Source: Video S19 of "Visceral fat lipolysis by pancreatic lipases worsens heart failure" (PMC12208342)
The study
The authors ask how enzymes leaked from an injured pancreas act on neighbouring fat, and whether this matters in heart failure. Besides mouse and patient work, they expose cultured cells to purified enzymes and film them live.

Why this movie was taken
It belongs to a set on 3T3-L1 adipocytes (a mouse line differentiated until lipid droplets formed) exposed to honeybee venom phospholipase A2 (HbPLA2) together with "lipase", meaning recombinant human pancreatic triglyceride lipase fused to mCherry plus its cofactor colipase. Only the TO-PRO-3 channel is shown (purple on black): this dye is used as a sign of lost membrane integrity, entering cells whose membrane is permeable. Lipid droplets, mCherry-lipase and bright field were shown in other movies and are not visible here. Single panel, laser scanning confocal, 20x objective, one image every 3 min. The printed clock runs from 01:36 to 06:00, read as hours:minutes because this fits the 3-min interval; its zero point is not stated. No scale bar.

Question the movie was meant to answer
Does TO-PRO-3 labelling of the adipocytes change during exposure to the two enzymes, and if so when, where and in how many cells?

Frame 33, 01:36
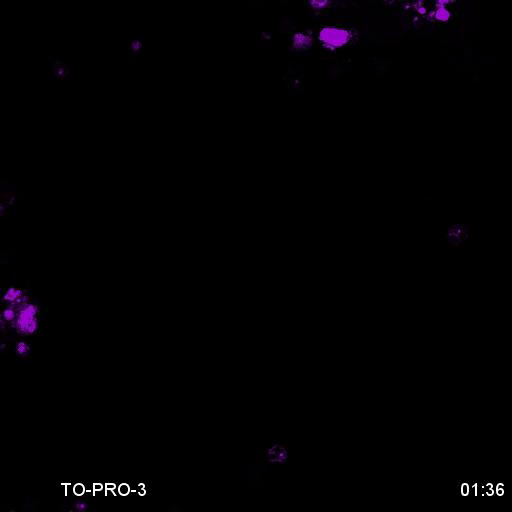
3T3-L1 adipocytes store triglyceride in lipid droplets, each coated by a phospholipid monolayer and enclosed within the plasma membrane. An intact membrane keeps out both large extracellular proteins and TO-PRO-3, a charged dye that fluoresces strongly once bound to nucleic acid. Secreted PLA2 cuts phospholipids into free fatty acid and lysophospholipid, while pancreatic lipase, helped by colipase, splits triglyceride but not phospholipid [PMC8287333]. A plausible logic is that PLA2 opens the membrane, lipase reaches the stored fat, and the released fatty acids do further damage.

At 01:36 most of the culture excludes the dye. Companion recordings of this same field show that the dark centre is packed with droplet-filled adipocytes, with lipase around but not inside them. The edge positives are not old corpses: the field was nearly dye-free at 00:00, and labelling grew from about 00:42.

Two kinds of body are labelled. Two faint round ones with bright foci are nuclei, the foci resembling mouse chromocentres. The right-hand nucleus took up dye at 01:30 although its cell still holds full droplets and little lipase, which fits a leak preceding lipolysis; the lower one belongs to a cell already stripped of droplets by 01:12. The brighter irregular clumps instead coincide with neutral-lipid stain and dense lipase, so they are fat under attack. Fatty acids may draw in the cationic dye there, but that is a guess.

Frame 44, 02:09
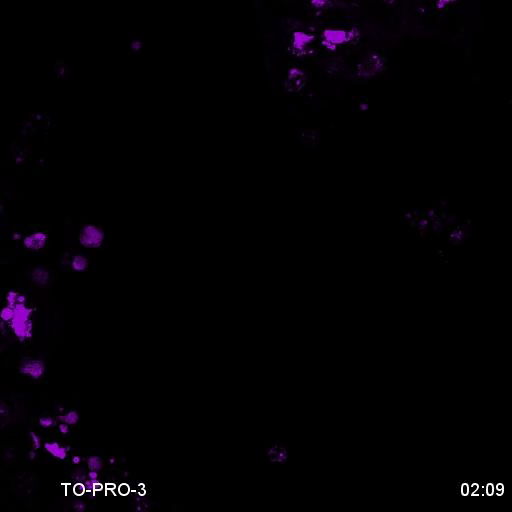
Adipocytes are being invaded by lipase from the edges of the field inward, and TO-PRO-3 follows it. From about 01:42 new bodies label beside the compromised cells at the upper edge, and from about 01:51 along the left side, where labelling is extensive by 02:09. In companion recordings of this field, lipase-dense territory grows from roughly a tenth to a fifth of the area, and the new dye lies within or at the rim of it.

One left-hand cell shows two steps. A dim, speckled nucleus stains at 01:51-01:57, while many of its droplets remain; smooth bodies beside it brighten by 02:03-02:09, and these carry neutral-lipid stain and lipase, so they are droplets. The weak speckles and the later bright bodies are thus different structures: nuclear leak first, then lipase on fat. The specks that appear by 02:06 around the right-hand nucleus are likewise droplets of a neighbouring cell that lipase has just entered, a separate starting point.

Fatty acids and lysophospholipids released from failing cells could injure neighbours, which would explain the advancing edge. The two dim nuclei barely change over 33 minutes: dye on nuclear DNA stays weak here, far below the signal in attacked fat. The centre still shows no dye entry.

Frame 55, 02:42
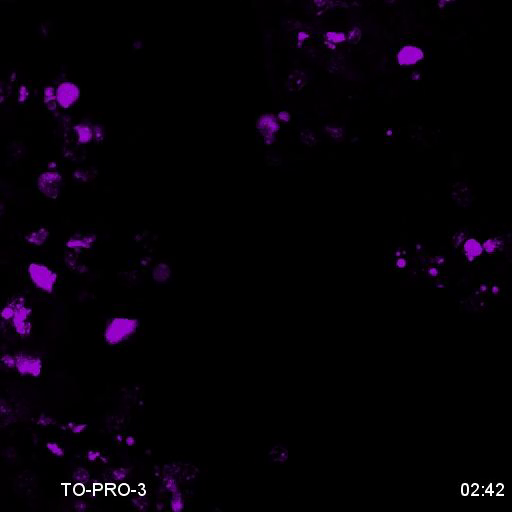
Lipase now floods adipocytes one after another, and their droplets take up TO-PRO-3 within minutes. On the left one body goes from faint at 02:09 to intense by 02:15, and another, farther in, from dim at 02:36 to bright by 02:42. On the right two turn bright at 02:24, and near the upper edge one does by 02:42. In companion recordings of the field all of these carry neutral-lipid stain and lipase: they are droplets, not nuclei. The jump therefore reports a change in attacked fat inside an opened cell, perhaps fatty acids that bind the cationic dye, rather than dye flooding onto DNA.

Lipase territory doubles to about 40% of the area, while intact droplets decline. It spreads inward from the left and upper edges, but the right-hand group grows from a single cell that lipase entered at about 02:00. Dye thus follows several expanding territories, not one front, and the centre still excludes it.

The right-hand nucleus fades at about 02:15-02:18, as lipase fills its surroundings, perhaps by losing nucleic acid, collapsing or leaving focus. The older upper clumps shrink along with their lipid stain, which fits digestion of the fat. The lower nucleus, in a cell already stripped of droplets, still barely changes.

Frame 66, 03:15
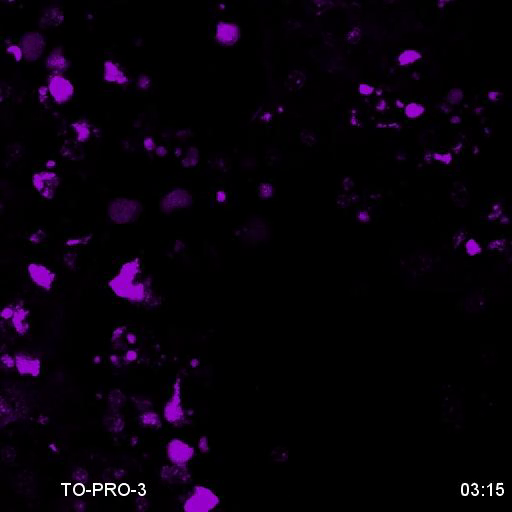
Lipase reaches cells farther into the field, and opened adipocytes fuse their droplets before the fat takes up dye. At 03:15 two broad, smooth, dim bodies appear in the upper central region. Companion recordings of this field show them to be large droplets, formed as a cell's smaller droplets coalesced over the preceding half hour and now touched by lipase. Losing the phospholipid and protein coat would allow such fusion, though the coat is not imaged.

Below them on the left, bodies label in succession toward the lower edge between 02:54 and 03:15, while a separate group appears at the upper right by 02:54. Lipase territory grows from about 40% to over 60% of the area, its separate patches beginning to merge. The lower right still holds intact, lipase-excluding adipocytes; the right-central area is largely thinly spread, droplet-poor cells, so its darkness does not by itself mean intact membranes.

Notched and teardrop-shaped bodies are deforming fat rather than indented nuclei. The inner-left body loses most of its signal by 02:48, leaving a small lipid remnant, and small round droplets brighten just below it by 03:15: dye disappears as the fat that held it is consumed or dispersed. Because such signals fade, the number visible at any moment underestimates how many cells have been attacked.

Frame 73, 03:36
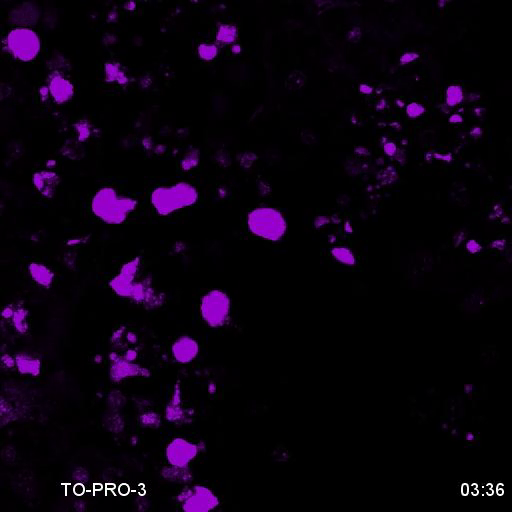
Lipase now attacks the central adipocytes in quick succession. The two dim bodies seen at 03:15 brighten strongly by 03:21, together with a third nearer the centre, and two below, barely detectable at 03:18, are intense by 03:30. Each takes roughly 6-12 minutes. Companion recordings of this field show neutral-lipid stain and lipase in these bodies, the lipid stain intensifying first: they are merged droplets, and the smooth, graded rise is fat acquiring TO-PRO-3 as lipase works on it. Fatty acids accumulating at or in the droplet could bind the dye progressively; display saturation hides any later increase. The first two bodies also enlarge and become notched or waisted, which fits droplets merging and deforming rather than nuclei swelling.

A broad droplet on the lower left already carries lipid stain and lipase at 03:15 yet stays dark until about 03:27. Lipase contact alone therefore does not produce the dye signal, and simple colour spill-over explains it poorly.

Intact droplets continue to disappear as lipase territory approaches three-quarters of the area. In the lower right a thin cell with small droplets has just been engulfed: its fat specks label at 03:27-03:36, opening another site ahead of the main advance. Inward succession strengthens the case for spread from attacked cells to their neighbours.

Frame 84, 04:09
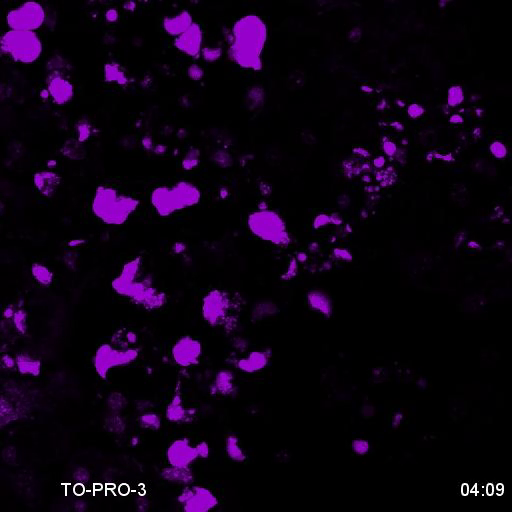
Lipase keeps advancing through the central adipocytes toward the right, and fat already under attack begins to break up. Just below centre one droplet appears in the dye channel between 03:48 and 03:54 and is crescent-shaped by 04:03. Farther right another is dim at 04:03 and bright by 04:09, and a faint one between these and the older bodies has just begun to stain. A broad body near the upper edge goes from faint at 03:48 to intense by 03:54, then enlarges and becomes waisted. In companion recordings of the field all are large droplets that first carried neutral-lipid stain alone. Crescents and waists are therefore the shapes of deforming, merging or partly digested fat.

One central body becomes ragged as granules accumulate beside it. The granules carry lipid stain too, so the droplet is fragmenting; nothing here indicates chromatin spilling from a nucleus. Several upper-right bodies shrink or fade as their lipid disappears.

The lower-right specks were the small droplets of a thin cell that lipase had entered; by 03:42 nearly all its fat had gone, leaving only a very faint, speckled nucleus. A droplet-poor cell can thus be opened and emptied with almost no lasting TO-PRO-3 signal. A droplet in a neighbouring cell there stains by 04:09. Spread from cell to cell remains the simplest account, from several starting points.

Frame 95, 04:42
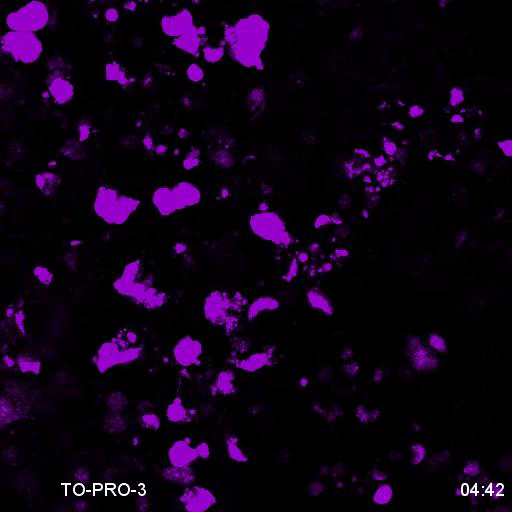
Lipase now reaches the lower-right adipocytes, the last large group with intact droplets. Several patchy bodies brighten there between 04:15 and 04:24, but most stay dim. A diffuse body appears higher up by 04:30 and brightens by 04:36, with a compact one beside it at 04:42; near the lower edge, two more stain late. Companion recordings of this field show that the patchy bodies are clusters of small droplets, and that the diffuse one is a single very large droplet which lipase entered at about 04:27. Intact, lipase-free droplets fall from about 4% to under 1% of the area.

The faint central body seen at 04:09 becomes a bright crescent by 04:15 and then holds steady, a droplet flattened as it is digested. The separate lower-right droplet that was bright at 04:09 fades by 04:24, so small fat bodies label and vanish within about a quarter of an hour, while large ones persist, as expected if persistence depends on how much fat there is to consume.

Granules brighten and coarsen beside the ragged central droplet, and its lower neighbour and the broad upper body also fray, continuing the break-up of fat into smaller pieces. The remaining unlabelled cells are failing in the order that lipase reaches them, though differences in droplet load also shape how bright each becomes.

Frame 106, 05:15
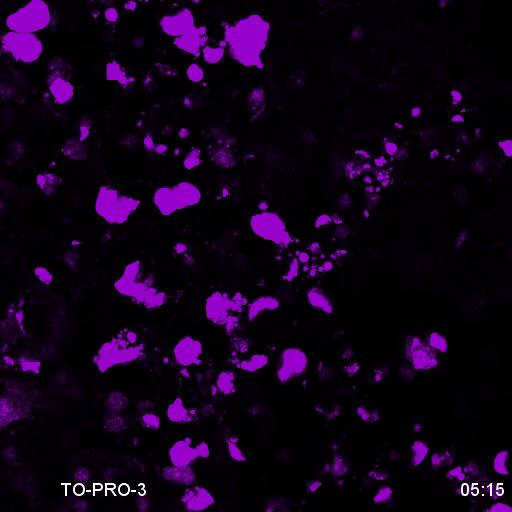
Lipase takes the last large intact droplets in this interval, so few new bodies label. One just below centre is barely visible at 04:51, clearly stained by 04:57 and intense by 05:00-05:03, then becomes notched. Companion recordings of this field show a big droplet with a rim of lipase around it before the dye rises, and by 05:15 no lipase-free droplets remain. It had stayed dark while fat on both sides was already labelled and the surrounding surface was coated with lipase, so arrival of lipase next to a cell does not by itself set the time of attack; its membrane or droplet coat probably held longer. Near the lower-right edge another droplet goes from dim at 04:48 to a bright crescent by 05:00.

The very large droplet on the right brightens only gradually over the half hour, perhaps because lipase works inward from the surface of so much fat. Granules around the frayed central-lower droplet largely disappear, which fits small lipid fragments being consumed or dispersing. Most older large bodies hold steady.

The right-central region remains dark here, but not because its cells resist: it contains thinly spread, droplet-poor cells and surface now covered by lipase. With little fat to label, attacked cells there leave almost no bright signal.

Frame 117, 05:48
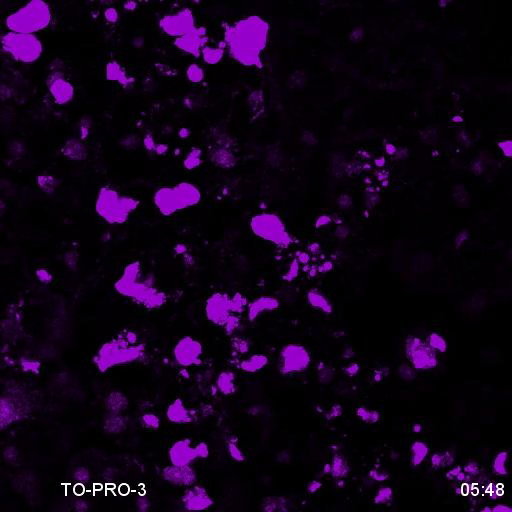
New labelling has nearly stopped: no additional large body takes up dye in these 33 minutes. Companion recordings of this field show why, since every droplet-filled adipocyte has already been attacked and lipase covers almost the whole area. The plateau therefore marks exhaustion of intact droplets rather than a resistant group of adipocytes, and it does not require loss of enzyme activity.

The droplet below centre that brightened at about 05:00 loses its tapered tail between 05:21 and 05:27 and becomes rounder, keeping a shallow notch on one side. Its lipid stain changes shape in the same way, so this is fat being eroded or rounding up under surface tension, not a nucleus springing back from a dent.

Small upper-right bodies fade, several disappearing by 05:42, and the granule cluster beside them thins; small bodies on the left also shrink. Their lipid stain declines as well, which points to continuing digestion or dispersal of small residues, although bleaching could contribute to dimming. Large bodies keep their dye, but their lipid stain slowly weakens, so they probably hold more fatty acid and less triglyceride than at first. That shift in composition is a guess, because neither dye measures it.

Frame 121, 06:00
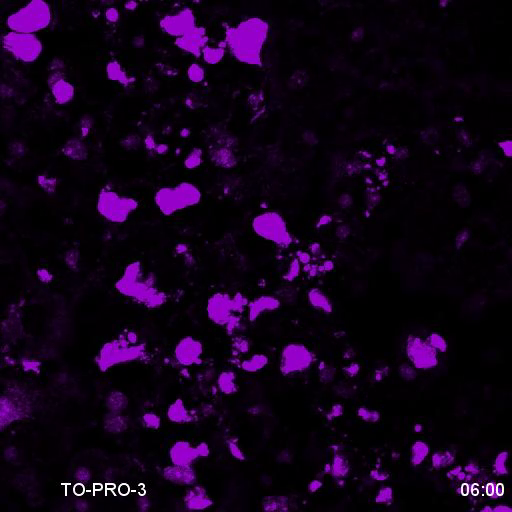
The culture has reached a plateau: no additional large body takes up TO-PRO-3 in these last 12 minutes, and the bright central ones keep their shapes. They are fat residues, so their persistence says how long attacked fat holds the dye, not that DNA stays in place; nor can it show whether any membrane resealed. The diffuse right-hand droplet looks slightly brighter and more even, but signal also rises a little across this channel and the lipid channel from 05:51, so part of that is probably a focus or display change. A few small residues on the right shrink slightly.

Faint round bodies of nuclear size, some with bright foci, persist in the upper right within lipase-covered, droplet-free cells. These are probably the nuclei of dead adipocytes and other cells, so the darkest part of the field is full of damaged cells, not empty or resistant ones.

Overall, TO-PRO-3 labelling spread from the edges and several separate cells through the whole adipocyte layer. Untreated adipocytes in the same study keep their droplets and show dye in only a few cells over 7 hours, so the change comes from the enzymes rather than from culture or imaging; this movie alone cannot divide the effect between PLA2 and lipase.

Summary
3T3-L1 adipocytes hold triglyceride in phospholipid-coated droplets behind a plasma membrane that normally excludes TO-PRO-3. PLA2 cuts phospholipids, and lipase with colipase cuts triglyceride; the products, fatty acids and lysophospholipids, can disrupt membranes. The movie shows dye uptake; companion recordings of the same field show lipid, lipase and bright field.

The field was nearly dye-free at 00:00. From about 00:42 a few cells labelled, and at 01:36 positives lay near the edges. Labelling grew from there, mainly on the left and upper edge, with a separate group on the right by 02:42. From 03:15 to 04:09 it moved through the centre, and from about 04:15 through the lower right; the last large body brightened around 05:00, and labelling then plateaued. Dense lipase advanced over the same cells, usually a few minutes ahead. Most large bright bodies are merging or deforming lipid droplets under lipase attack; the dim round bodies with foci are nuclei. Labelling stopped when no intact droplets were left.

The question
Yes, TO-PRO-3 labelling changes: it rises from almost nothing at 00:00 and a few positions at 01:36 to about a hundred labelled bodies by 05:15, then barely grows to 06:00. It runs broadly inward and then to the lower right, from several starting points (02:42, 04:09, 05:15).

How many cells is answered only partly. The bright signal is mostly fat, one cell can give several bodies, signals fade as fat is consumed, and nuclei of opened cells stain weakly, so bright area is not a count of dead cells. Lipase fluorescence first appears at 00:12, which places the start of dye entry about half an hour later; when PLA2 was added is not shown. Untreated adipocytes of the study show dye in few cells over 7 hours, so the enzymes cause the change, but this movie cannot separate their shares.

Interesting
1. TO-PRO-3, a nucleic-acid dye, labels attacked droplets far more brightly than nuclei (03:15-03:36). In 44 of 49 large bodies tracked, neutral-lipid stain was strong when the dye arrived, while droplets without lipase stayed dark. Fatty acids may bind the cationic dye, or released nucleic acid may coat the fat; spill-over from very concentrated lipase is not fully excluded. Test: add TO-PRO-3 to protein-free triglyceride droplets with lipase, with and without fatty-acid-binding albumin, and image each dye alone.

2. Membrane leak can precede lipolysis. The right-hand nucleus took up dye at 01:30, about 36 minutes before dense lipase reached it, whereas large droplets labelled a median of 6 minutes after lipase became dense in them. Clear for this one nucleus, not yet general. Test: score nuclear dye, lipase entry and droplet loss cell by cell with a nuclear marker, with PLA2 or lipase omitted.

3. Attack passes from cell to cell as expanding lipase territories rather than at random. Released fatty acids may open neighbours, but unequal susceptibility also contributes, since one droplet among attacked cells held out until about 04:51. Moderately likely. Test: add albumin or a lipase inhibitor after the first cells open and measure whether the territories stop growing.

